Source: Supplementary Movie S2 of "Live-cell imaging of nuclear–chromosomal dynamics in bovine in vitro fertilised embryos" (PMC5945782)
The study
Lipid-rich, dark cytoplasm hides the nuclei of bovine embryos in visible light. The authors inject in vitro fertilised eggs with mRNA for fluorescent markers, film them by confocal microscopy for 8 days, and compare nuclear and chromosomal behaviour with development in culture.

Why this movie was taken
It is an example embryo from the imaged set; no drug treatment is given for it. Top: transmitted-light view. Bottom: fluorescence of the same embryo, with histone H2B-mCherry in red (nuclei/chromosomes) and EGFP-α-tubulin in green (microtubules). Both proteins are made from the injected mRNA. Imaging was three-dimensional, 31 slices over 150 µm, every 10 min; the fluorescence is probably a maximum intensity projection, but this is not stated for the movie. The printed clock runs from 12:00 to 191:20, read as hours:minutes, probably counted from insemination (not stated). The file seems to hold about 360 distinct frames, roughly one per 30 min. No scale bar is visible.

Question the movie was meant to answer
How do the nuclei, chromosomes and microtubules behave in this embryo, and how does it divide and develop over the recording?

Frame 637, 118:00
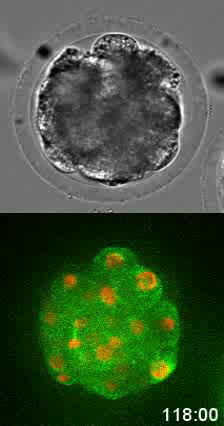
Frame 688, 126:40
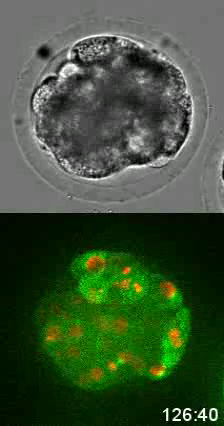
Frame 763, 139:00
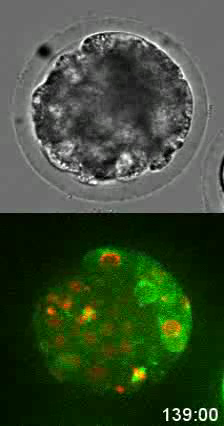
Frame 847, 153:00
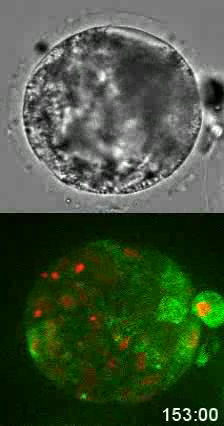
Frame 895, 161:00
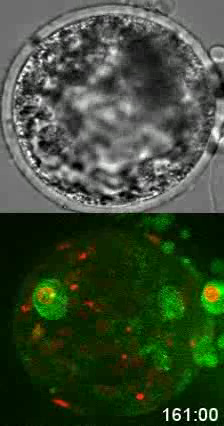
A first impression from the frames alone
Lagging cells keep high tubulin signal although cleavage alone should not dilute it. From 119:40 the large cells become clearly brighter in EGFP-tubulin than small cells, and remain so at 161:00. My notes attributed this to fewer divisions. Yet cleavage partitions cytoplasm without adding volume, so protein concentration should stay equal in large and small cells. The gap therefore suggests faster turnover of injected mRNA or tubulin in cycling cells, or failure of lagging cells to clear it, perhaps along with failed genome activation. Depth and poor axial sampling of small or thin cells could also lower their signal.

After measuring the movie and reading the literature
Some left-behind embryo cells keep their tubulin label
In two cow embryos most cells lose an injected-mRNA tubulin label as the blastocyst forms, while four of six late-dividing cells or regions counted stay brighter, which thinning-out by cell division cannot explain; the cause is untested.

Cell-centre concentration, label turnover and genome activation cannot be measured in these projected movies, so the cause stays open. What can be checked is whether late-dividing cells are greener, when, and in how many.

The late difference is real but not universal. Four of six late-dividing cells or regions rise above the small-cell mass: three of four in S2 and one of two in S4. In S2 at 139 h three peripheral regions sit at 1.6-2.2 times the core, above the range of random discs (0.69-1.33). The top cell, with a large ring-shaped nucleus, stays at 0.95-1.15. In S4 the right late cell is 1.23-1.30 at 122 h, while the upper-right one is 0.86-1.03. Being large or late is therefore not enough.

The start is later than the first reader stated. S2 large/small ratios are 0.84-1.04 from 90 to 125 h, including 0.97 at 119:40. They then go to 1.35, 1.09, 1.48, 1.93 by 139 h, and to 3-4 at 150-161 h. An automated spread agrees. Display scaling shifts between frames, so only ratios count.

S4 shows which side changes. Green bodies beside the zona serve as a reference of unknown identity. From 109 to 152 h the small cells fall from 0.57 to 0.19 of it and the bright region only from 0.54 to 0.45. So most cells lose label; a few keep it.

The reader is right that partitioning cytoplasm does not dilute protein. Persistence after division rests on one S4 event and is weak at first: 1.04-1.36 at 133:40, clearer from 142 h. Size alone fails, since early large cells show no gap. Edge position would darken cells, because the ordinary rim is 0.65-0.74 of the core. Swelling inflates late S2 values, but S4 falls at constant outline area. Depth loss exists (Fig. 4C). Bright nuclei and spindles among the small cells argue against it as the main cause, but do not exclude it.

The simplest reading is slower net loss of label in some excluded or late cells, at 60%. Failed genome activation, suggested by mouse mRNA clearance and bovine ligase timing, is inference at 25%.

The paper's Fig. 4B shows the fading without comment. Exclusion of abnormal cells is known, nearest in human embryos. What is left as new is label retention in some of them, in two embryos, after a limited search.

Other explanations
1. Depth, thin cells or projection bias. For: Fig. 4C shows green fading with depth; no stacks; trophectoderm is thin late. Against: no gap at 90-122 h despite size differences; ordinary rim is darker than core (0.65-0.74); red nuclei and green spindles on the small-cell side are still bright (red peaks 180-219; green maxima to about 200-220 in 709-831). As main cause 20%.
2. Cavity swelling or growth. S2 outline grows 14.6k to 17.5k px (122-135 h) and 24.9k (152 h), at most about 1.3x and 2.2x in volume, so it can inflate S2. S4 area is flat at first. As main cause 8%.
3. Shrinkage of dying or squeezed cells concentrating the label: plausible for S2 crescent cells at 116-128 h; in S4 bright/body does not rise. 10%.
4. Division dilution: rejected in principle, because partition does not change concentration. The test of persistence after division is 1 event and weak.
5. Photobleaching: the field shares exposure. Under 3%.
6. Unequal label from the first cleavage: rejected for S2 as a simple account, ratios near 1 until 122-125 h. In S4 the right cell is already 1.23-1.30 at 122 h but about 1 at 109-115 h.
7. Frame scaling: real, cancels in ratios.
8. Extra microtubule polymer around lagging nuclei: local hot spots exist at 109-122 h in S2; later signal fills the cytoplasm. 10%.

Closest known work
NEAREST: PMC5575028 (opened, passages): human embryos; cells from tripolar or other abnormal mitoses fail to join the compacting morula and stay outside the blastocyst; the authors hypothesise disruption after genome activation. Same: direct cleavage, exclusion. Different: no reporter or label retention. Left as new: that some such cells in bovine embryos keep an injected-mRNA tubulin label while the compact mass loses it.
PMC10875028 (opened, passages; review): non-dividing aneuploid blastomeres excluded from primate blastocysts. No label retention.
PMC6954448 (opened, passages): mouse; part of maternal mRNA decay needs zygotic transcription. A possible mechanism; different stage, mRNA, whole embryos.
PMC4732672 (opened, passages): bovine CUL1, SKP1, RBX1 switched on around genome activation; CUL1 protein rises to morula. A possible degradation route; not cell by cell.
PMC9528162 (opened, passages): bovine multipolar divisions with H2B-mCherry and EGFP-MAP4; live imaging covers the zygotic division only.
PMC6972754 (opened, keyword search only): mouse segregation errors; no relevant tubulin passage found.
PMC10310642 and PMC11627504: abstracts only.

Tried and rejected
Absolute brightness over time: frame scaling varies. S4 external bodies as reference before about 100 h: they arrive at about 82 h, then leave focus. Brightness equals size: no gap at 90-122 h. All lagging cells retain label: rejected, 4 of 6. My earlier claim that cells stay bright after division as a general rule: narrowed to 1 weak event. Right-hand nucleated body at 152-171 h as a lagging cell: outside the zona, possibly from a neighbour. S3 as control: H2B only.

